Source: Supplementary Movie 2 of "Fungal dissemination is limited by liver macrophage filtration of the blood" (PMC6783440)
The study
The authors use intravital microscopy of the exposed liver in living, anaesthetised mice to study what happens to fungal cells travelling in the blood, and what part, if any, Kupffer cells (macrophages resident in the liver) play.

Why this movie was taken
It compares two treatments side by side. Left panel ("PBS lipo"): mouse given control PBS liposomes. Right panel ("CLL lipo"): mouse given clodronate liposomes to deplete Kupffer cells, a treatment given 24 h before infection. Both received GFP-expressing Cryptococcus neoformans H99 yeast (100 million cells in the methods) through a tail-vein catheter, with recording begun immediately. Green is the GFP of the yeast; no label for Kupffer cells or vessels is stated for this movie. 20× objective, superficial liver (up to about 40 µm deep), about 1 frame per second; the printed clocks run from 0 to about 6 min 30 s. Printed scale bar 20 µm.

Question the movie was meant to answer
How do the yeast cells behave in the liver after injection, and does this differ between the two treatments?

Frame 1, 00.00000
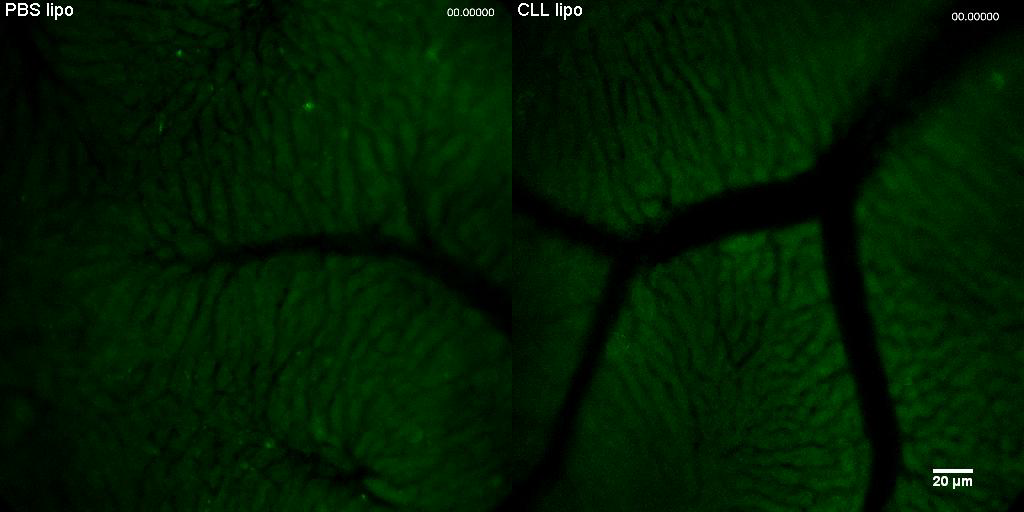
The liver here is acting as a blood filter that has barely met its challenge. Plates of hepatocytes, visible by what is probably their own autofluorescence (flavins or lipofuscin), alternate with narrow dark sinusoids, the capillaries that carry portal and arterial blood toward the central veins. The sinusoids converge on broad dark vessels, probably venules. Blood has no label, so these channels appear as gaps. By the printed bar the plates repeat every 10 µm or so. Reported mouse hepatocyte volume and sinusoid radius (PMC3996365) predict more than 20 µm, so bar-based distances and speeds may be two- to threefold too low.

Kupffer cells normally sit inside the sinusoids, where they bind and engulf particles. In other work their capture of Cryptococcus depends on complement C3 and its receptor CRIg (PMC7960509). They are unlabelled, so neither their presence on the PBS side nor their loss after clodronate can be confirmed here. The yeast's capsule hinders phagocytosis, and its size could also wedge it in a narrow sinusoid. The comparison therefore asks whether arrest depends on macrophages or simply on vessel calibre.

At time zero the PBS liver has a few bright points among its plates, possibly the first GFP yeast, though autofluorescent granules remain possible; the clodronate liver has only a faint spot near its edge. One frame cannot show whether any is held or passing.

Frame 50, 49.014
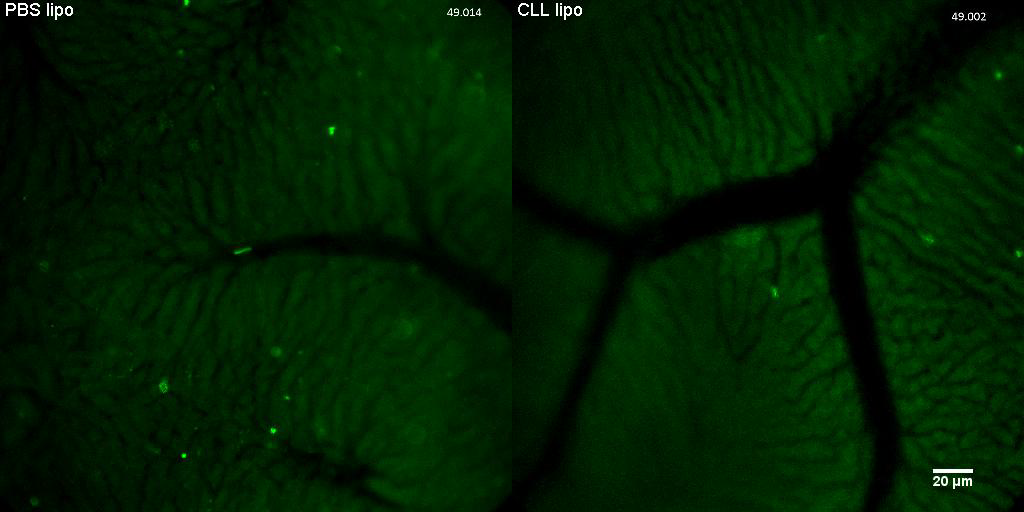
Yeast are now reaching both livers; some come to rest in the sinusoids while others are carried through. In the PBS liver, the bright cell among the hepatocyte plates creeps at first, then advances about 17 µm in short steps, lodges by 0:13 and holds through 0:49. Another stays in the upper bed from about 0:05. In the lower bed one yeast slows from about 10 to 2 µm/s as blood pushes it toward the broad vessel and stops near 0:45. Several others pass straight through, and a streak in the broad vessel at 0:49 is probably a yeast in faster blood.

The clodronate liver also retains yeast: the spot near its upper field edge has stayed since the start, and a second lodges at the lower edge by 0:14. Yet a cell entering at 0:44 covers roughly 50 µm in 5 s toward a large vessel without stopping, and another reaches the vessel junction at 0:48. A dim yeast appears in the upper sinusoids at 0:48, too recently to call held.

Such slowing and stopping fits wedging in a capillary, or adhesion to endothelium or a macrophage. Early arrest on the clodronate side makes trapping by vessel calibre plausible, but residual Kupffer cells remain possible. Stopping does not show engulfment.

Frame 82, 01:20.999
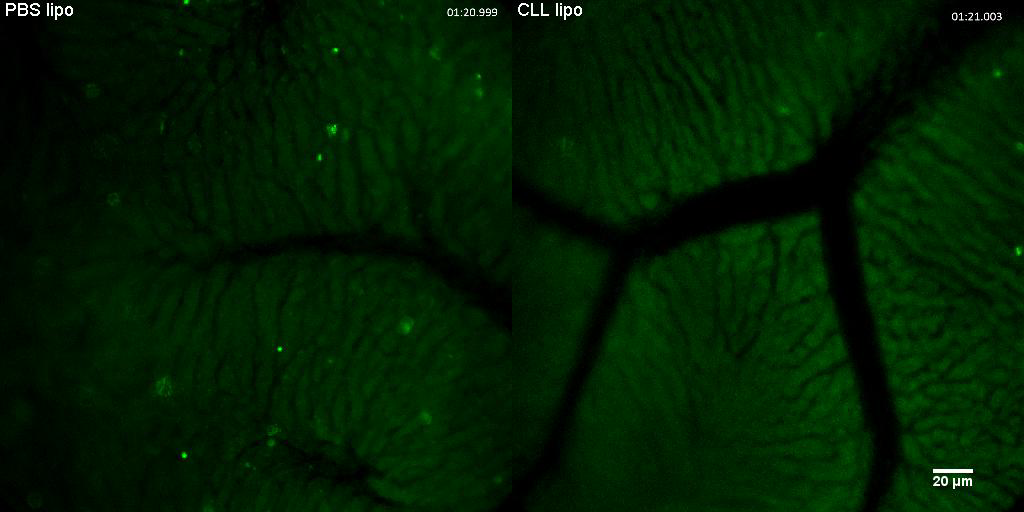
The two livers are beginning to diverge in how well they hold yeast. In the PBS liver, the early cell among the hepatocyte plates remains fixed, and yeast that settled by about 0:54, above it and across the lower sinusoidal bed, are still in place at 1:21; roughly 14 stationary signals are now present that were absent at the start. Another has just appeared beside the early cell, too recently to call held. Lasting arrest against flow implies adhesion or wedging, and Kupffer cells are likely candidates for the grip, though they remain unseen.

The clodronate liver passes yeast instead. Those in its sinusoids at 0:49 move on into the large vessels within a few seconds. One crosses about 65 µm toward the right-hand branch between 1:05 and 1:09, and another about 50 µm toward the large vessel on the other side between 1:13 and 1:16. Sinusoids there are evidently wide enough to pass many yeast, which weakens my earlier suggestion of trapping by calibre alone. Still, three cells near the field's edge and the dim one in the upper sinusoids persist, so some retention survives, through wedging, endothelium or leftover macrophages. One field per mouse, with possibly unequal delivery, keeps this provisional.

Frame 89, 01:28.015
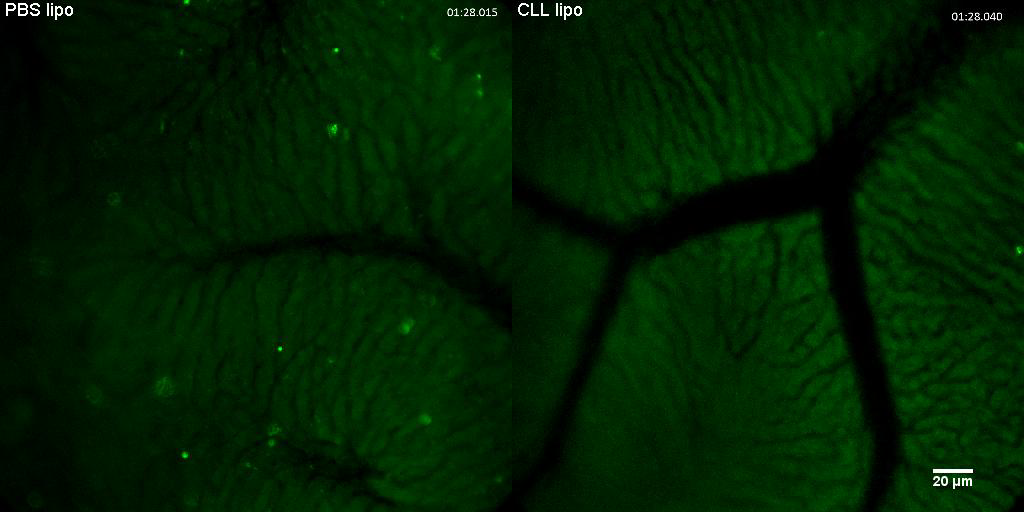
Blood is still carrying yeast through the sinusoids of both livers, and the PBS liver does not catch every cell. The newcomer beside its early captive was in transit: within a second it moves roughly 20 µm toward the broad vessel and is then gone. In the clodronate liver, a yeast near the vessel junction makes a similar step of about 15 µm toward the large vessel before disappearing. Both directions support my reading of these vessels as draining venules. Red cells in rat sinusoids average about 400 µm/s (PMC1550823), so these yeast were probably slowed by tight walls or brief contacts, though sampling once a second could hide stops and starts.

The treatments still differ in what stays. The longer-held PBS yeast do not move, as firm attachment or wedging would predict. In the clodronate liver, the upper-edge yeast that had stayed put since the first frame leaves its place at 1:24, so more than a minute of arrest was reversible there, and a streak in the large vessel at 1:26 lasts one frame. Two signals at the field's extreme edge and the dim one in the upper sinusoids remain. Kupffer-cell capture fits this contrast but is unproven.

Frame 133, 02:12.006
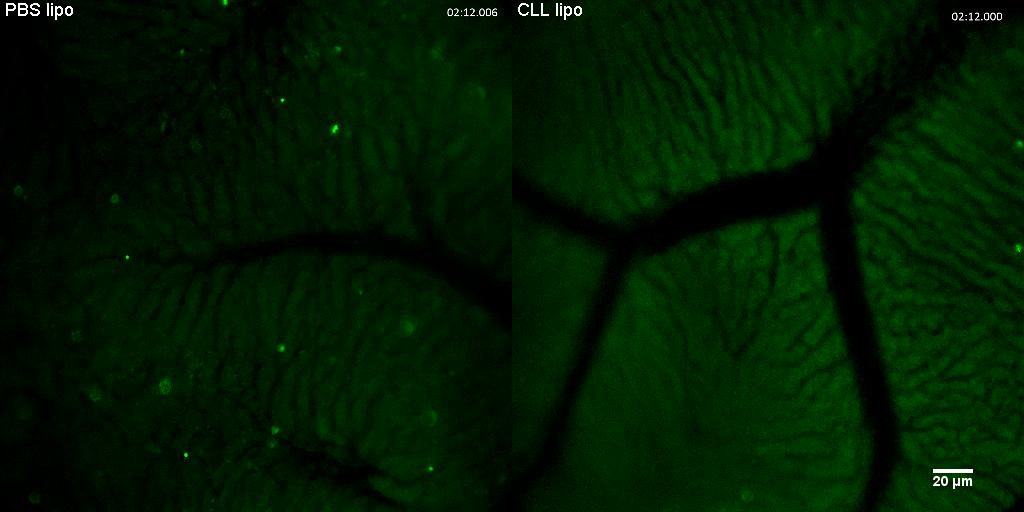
The PBS liver is still adding to its catch, with several more yeast settling in stages. One appears above the broad vessel by 1:43, shifts roughly 10 µm by 1:50, then barely creeps through 2:12. Another, apparently a single cell, advances toward the vessel's origin in steps and rests from about 1:57. A third, in the lower bed, holds its place from 1:43. The older captives stay fixed, so this is not tissue drift. A 10 µm step within seconds is too fast for macrophage crawling; blood is probably pushing yeast until tight walls or adhesive contacts, perhaps with Kupffer cells, hold them.

In the clodronate liver, two bright yeast cross the sinusoids at about 1:35 and are gone by 1:43, and another runs about 70 µm toward the large vessel between 2:00 and 2:04. Delivery clearly continues, yet only two edge signals and the dim yeast in the upper sinusoids persist, so poor retention, rather than an absence of arriving yeast, better explains its emptiness.

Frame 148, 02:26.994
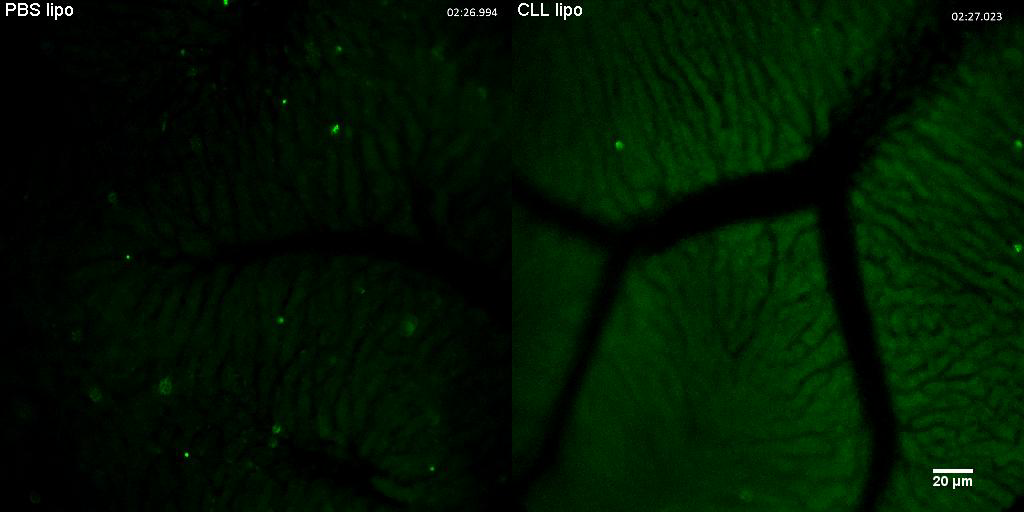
Yeast held in the PBS liver are not all locked in place. One in the lower sinusoidal bed stays put until about 2:20, then advances toward the broad vessel by roughly 14 µm, most of it in the last 5 s or so. Its neighbours barely shift, so the tissue is not carrying it. About 2-3 µm/s is faster than macrophages usually crawl, yet far slower than free sinusoidal blood, so the yeast is probably squeezing along a tight capillary or breaking and remaking weak contacts. PBS arrest can therefore be reversible too, which softens the contrast I drew earlier. Most captives still hold, and a streak beside the broad vessel at 2:17 shows another yeast passing through.

The clodronate liver still receives yeast. One cell at 2:14 is gone by 2:17, when streaks mark one or more yeast in a large vessel, absent by 2:20. Another enters the upper sinusoids near 2:24 and runs along the plates toward the large vessel at roughly 20-25 µm/s, still moving at 2:27. Two edge signals and the dim yeast in the upper sinusoids are the only ones held.

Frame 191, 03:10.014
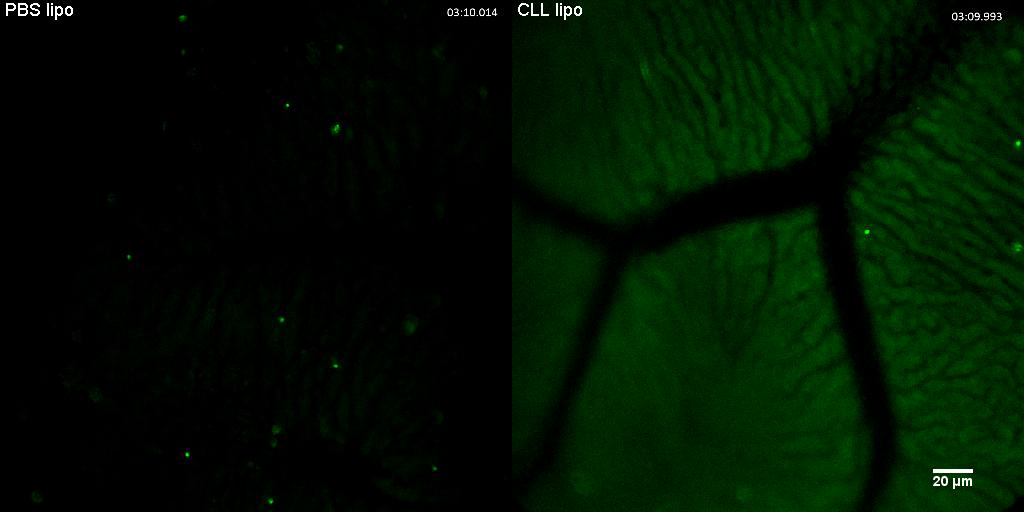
PBS captives are letting go and catching again, while the clodronate liver stops a yeast at the margin of a large vessel. In the PBS liver, a yeast held at the upper field edge since about 1:41 slips free near 2:53, moves roughly 20 µm and rests again from 2:57. A small one in the lower bed, held for over a minute, leaves for the broad vessel at 2:40. A dimmer, probably deeper one, held since 0:31, lets go around 2:40, lies about 30 µm nearer the vessel by 2:48 and has vanished by 3:03. A newcomer arrives in the lower bed near 3:01 and edges only a few micrometres after 3:03. Most captives stay fixed. The late fading of the PBS tissue and vessel is probably focus or illumination, since captives remain.

In the clodronate liver, the 2:27 yeast runs on into the large vessel. Another crosses about 70 µm from 2:42, slows from 20 to 5 µm/s as it nears the vessel, and stops beside it at 2:49, holding through 3:10 while a third passes close by. Braking just before the outlet fits a narrowing or growing adhesion; a surviving macrophage could also hold it.

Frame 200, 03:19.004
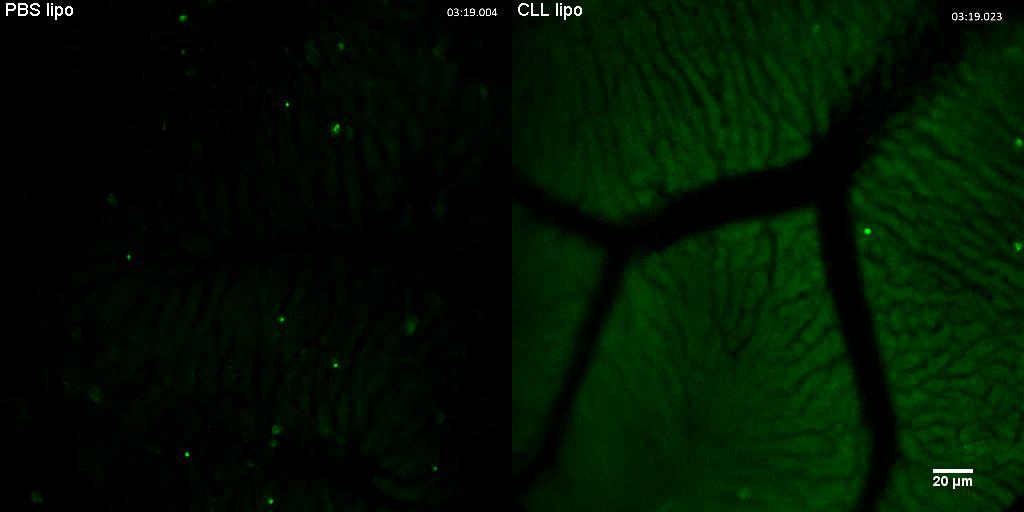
The clodronate liver lets another yeast run right through its sinusoids. A diffuse signal, probably one yeast below the focal plane (a small clump is possible), follows the direction of the plates toward the large vessel. It covers about 25 µm between 3:10 and 3:12, another 25 µm in the next second, and is gone at 3:14, presumably swept into the vessel. This apparent speeding up fits sinusoidal blood quickening toward its outlet, or a brief contact giving way. It again supports drainage into these vessels. The yeast beside the large vessel stays put through 3:19, about half a minute at one spot, and the edge signals persist, so this liver holds some cells for a time while passing others.

In the PBS liver, no captive visibly moves, including the two recent arrivals. A faint streak in the broad vessel at 3:12 suggests another yeast in transit. The tissue and vessel outline begin to return by 3:19 with yeast unmoved, supporting an imaging cause for their fading.

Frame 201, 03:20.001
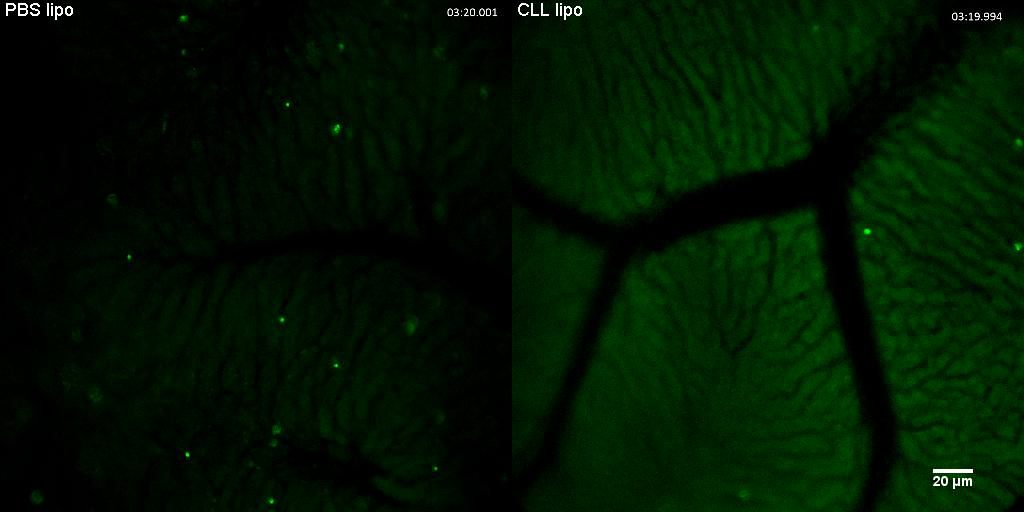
Neither liver visibly gains, loses or moves a yeast in this second, so the cells in view are being held, at least briefly, against blood that carried another yeast about 25 µm in one second shortly before. In the PBS liver, the captives on both sides of the broad vessel keep their places, including the two in the lower bed. In the clodronate liver, the yeast beside the large vessel and the edge signals also stay. One second cannot separate wedging from adhesion or a macrophage's grip, and it adds no evidence of engulfment.

The hepatocyte plates and vessel outline become clearer in the PBS liver while the yeast stay put, which again points to focus or illumination rather than a change in blood flow or tissue.

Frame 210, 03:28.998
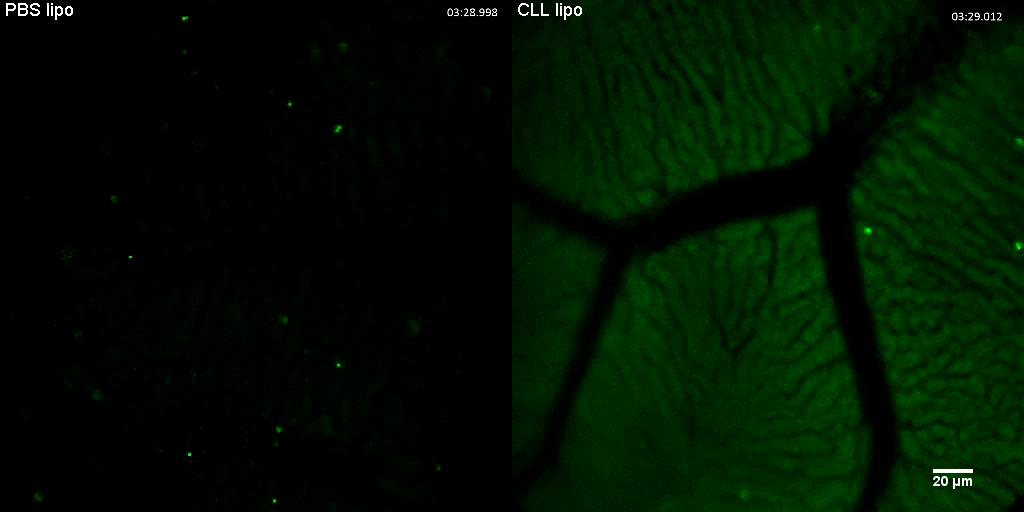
The clodronate liver is passing several yeast through separate sinusoids toward its large vessels, without retaining them. One, apparently a single cell, appears right of the large vessel at 3:22, beyond the held yeast. It moves about 12 µm in the first second and 20 µm in the next, reaches the vessel margin by 3:26 and is gone by 3:28. Another near the upper vessel advances about 15 µm between 3:26 and 3:28, leaving only a faint signal at 3:29. A third streaks toward the central vessel at 3:28 and is gone a second later. Convergence from different sides strengthens the case for drainage into venules. The yeast beside the vessel has now held for over 30 s while others slip past, so its grip is local: a narrow spot, an adhesive contact or a surviving macrophage.

In the PBS liver, the captives keep their relative positions and none clearly leaves. The tissue dims again while yeast blur unequally, consistent with a focal shift rather than release or killing.

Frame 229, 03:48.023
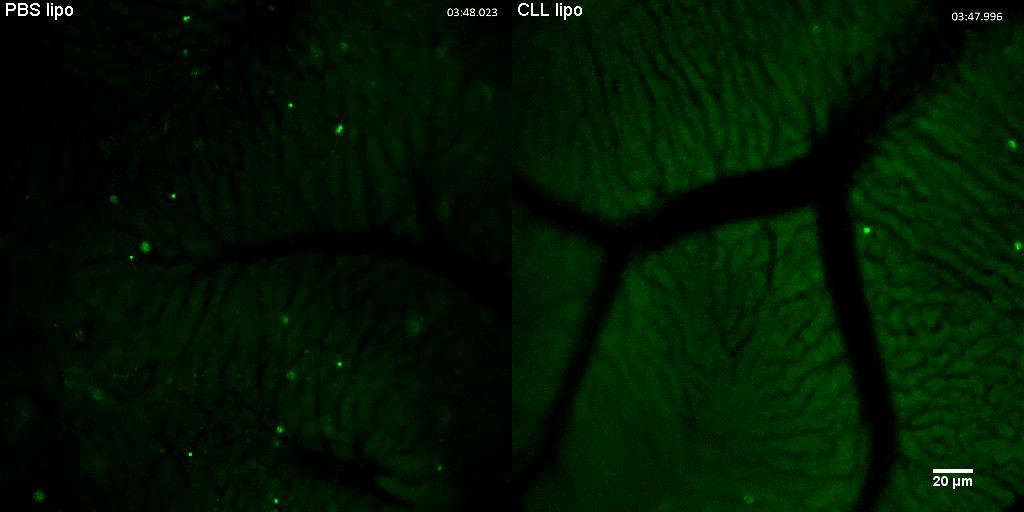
The PBS liver adds two yeast to its catch and brakes a third, each slowing as blood pushes it toward the broad vessel. A dim, probably out-of-focus one in the lower bed moves about 12 µm between 3:32 and 3:35, about 4 µm more by 3:38, and then rests. Another, above the vessel's origin, shifts about 6 µm over those first 3 s and holds to 3:48. A third enters beside an older captive at 3:44, moves about 15 µm in one second, then slows over the next three to less than 1 µm/s, too recently to call held. Older captives stay fixed. This deceleration fits growing adhesion or a narrowing fit, and Kupffer cells remain a plausible, unseen source of grip. None of it shows engulfment.

The clodronate liver gains no clear new captive: a diffuse signal near the vessel junction at 3:38 is absent by 3:42. Its vessel-side yeast has now held for about a minute, and the dim yeast in the upper sinusoids has stayed since 0:48, but the upper edge yeast slips 3-4 µm inward, so that hold is not rigid.

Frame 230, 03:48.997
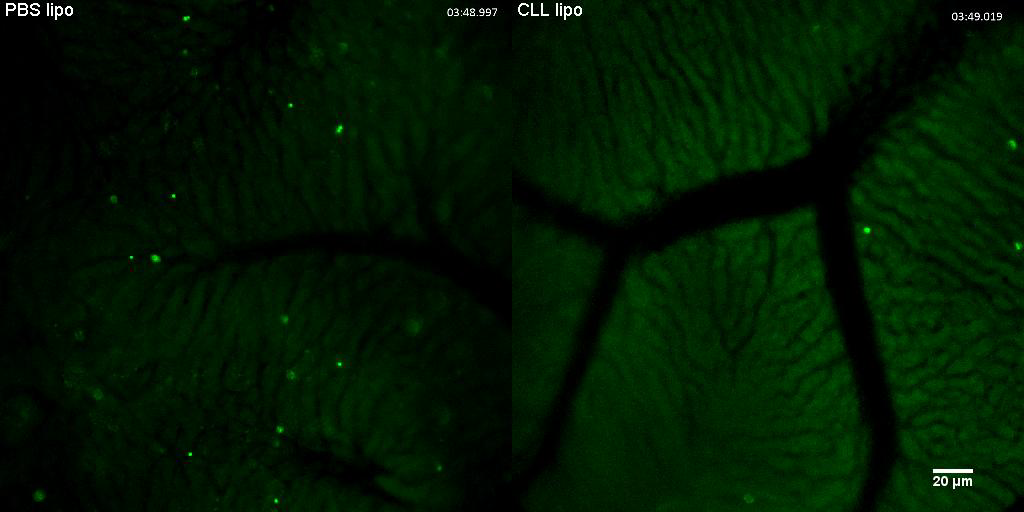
One yeast in the PBS liver is losing its hold and being carried toward the broad vessel. Lying beside an early captive at the vessel's origin, it moves about 7-8 µm in this one second, while that captive a few micrometres away and those in the lower bed stay in place, so the tissue is not shifting. It is the late arrival that had braked almost to rest by 3:48, so that pause was only a snag. Blood pressure probably pushed it past a tight spot or broke a weak contact. The step is too fast for a crawling macrophage and still slow for free flow, so the yeast probably remains in contact with the wall. Its neighbour's firm hold in the same area suggests that grip varies from site to site, whether through Kupffer cells, adhesion or vessel width.

The clodronate liver shows no clear arrival or departure, and its vessel-side yeast and edge signals hold.

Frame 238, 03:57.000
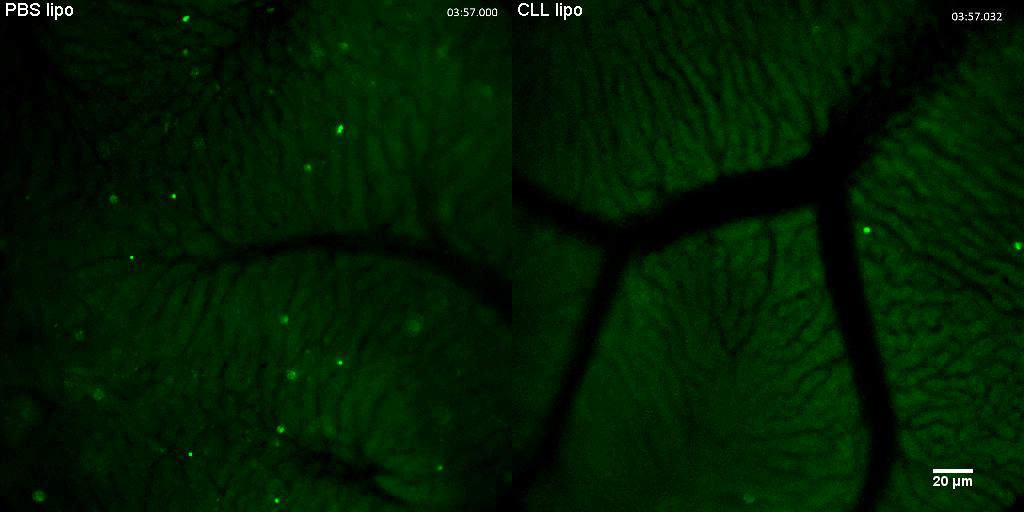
Long-held yeast are breaking free in both livers. In the clodronate liver, the upper edge yeast, held since about 0:10, moves inward by 3:50 and can be followed second by second, about 20 µm at a time, until it streaks into the vessel junction at 3:53. Its original site stays empty, so more than three minutes of arrest were reversible there, which would be unusual for a yeast fully engulfed by an anchored macrophage. The vessel-side yeast and lower edge signal still hold, while another streak crosses a large vessel at 3:52.

In the PBS liver, the yeast slipping at the vessel's origin streaks roughly 35 µm downstream by 3:50 and is then gone, confirming its release. More telling, a captive of about two minutes in the upper bed, in place since 1:50, travels about 30 µm toward the vessel in steps, pausing from 3:53 to 3:54 before moving again. Its bright neighbour stays fixed. Repeated snagging on tight walls or weak adhesive contacts could explain this. Most PBS captives remain, so the contrast is in how many yeast stay held, not whether release occurs.

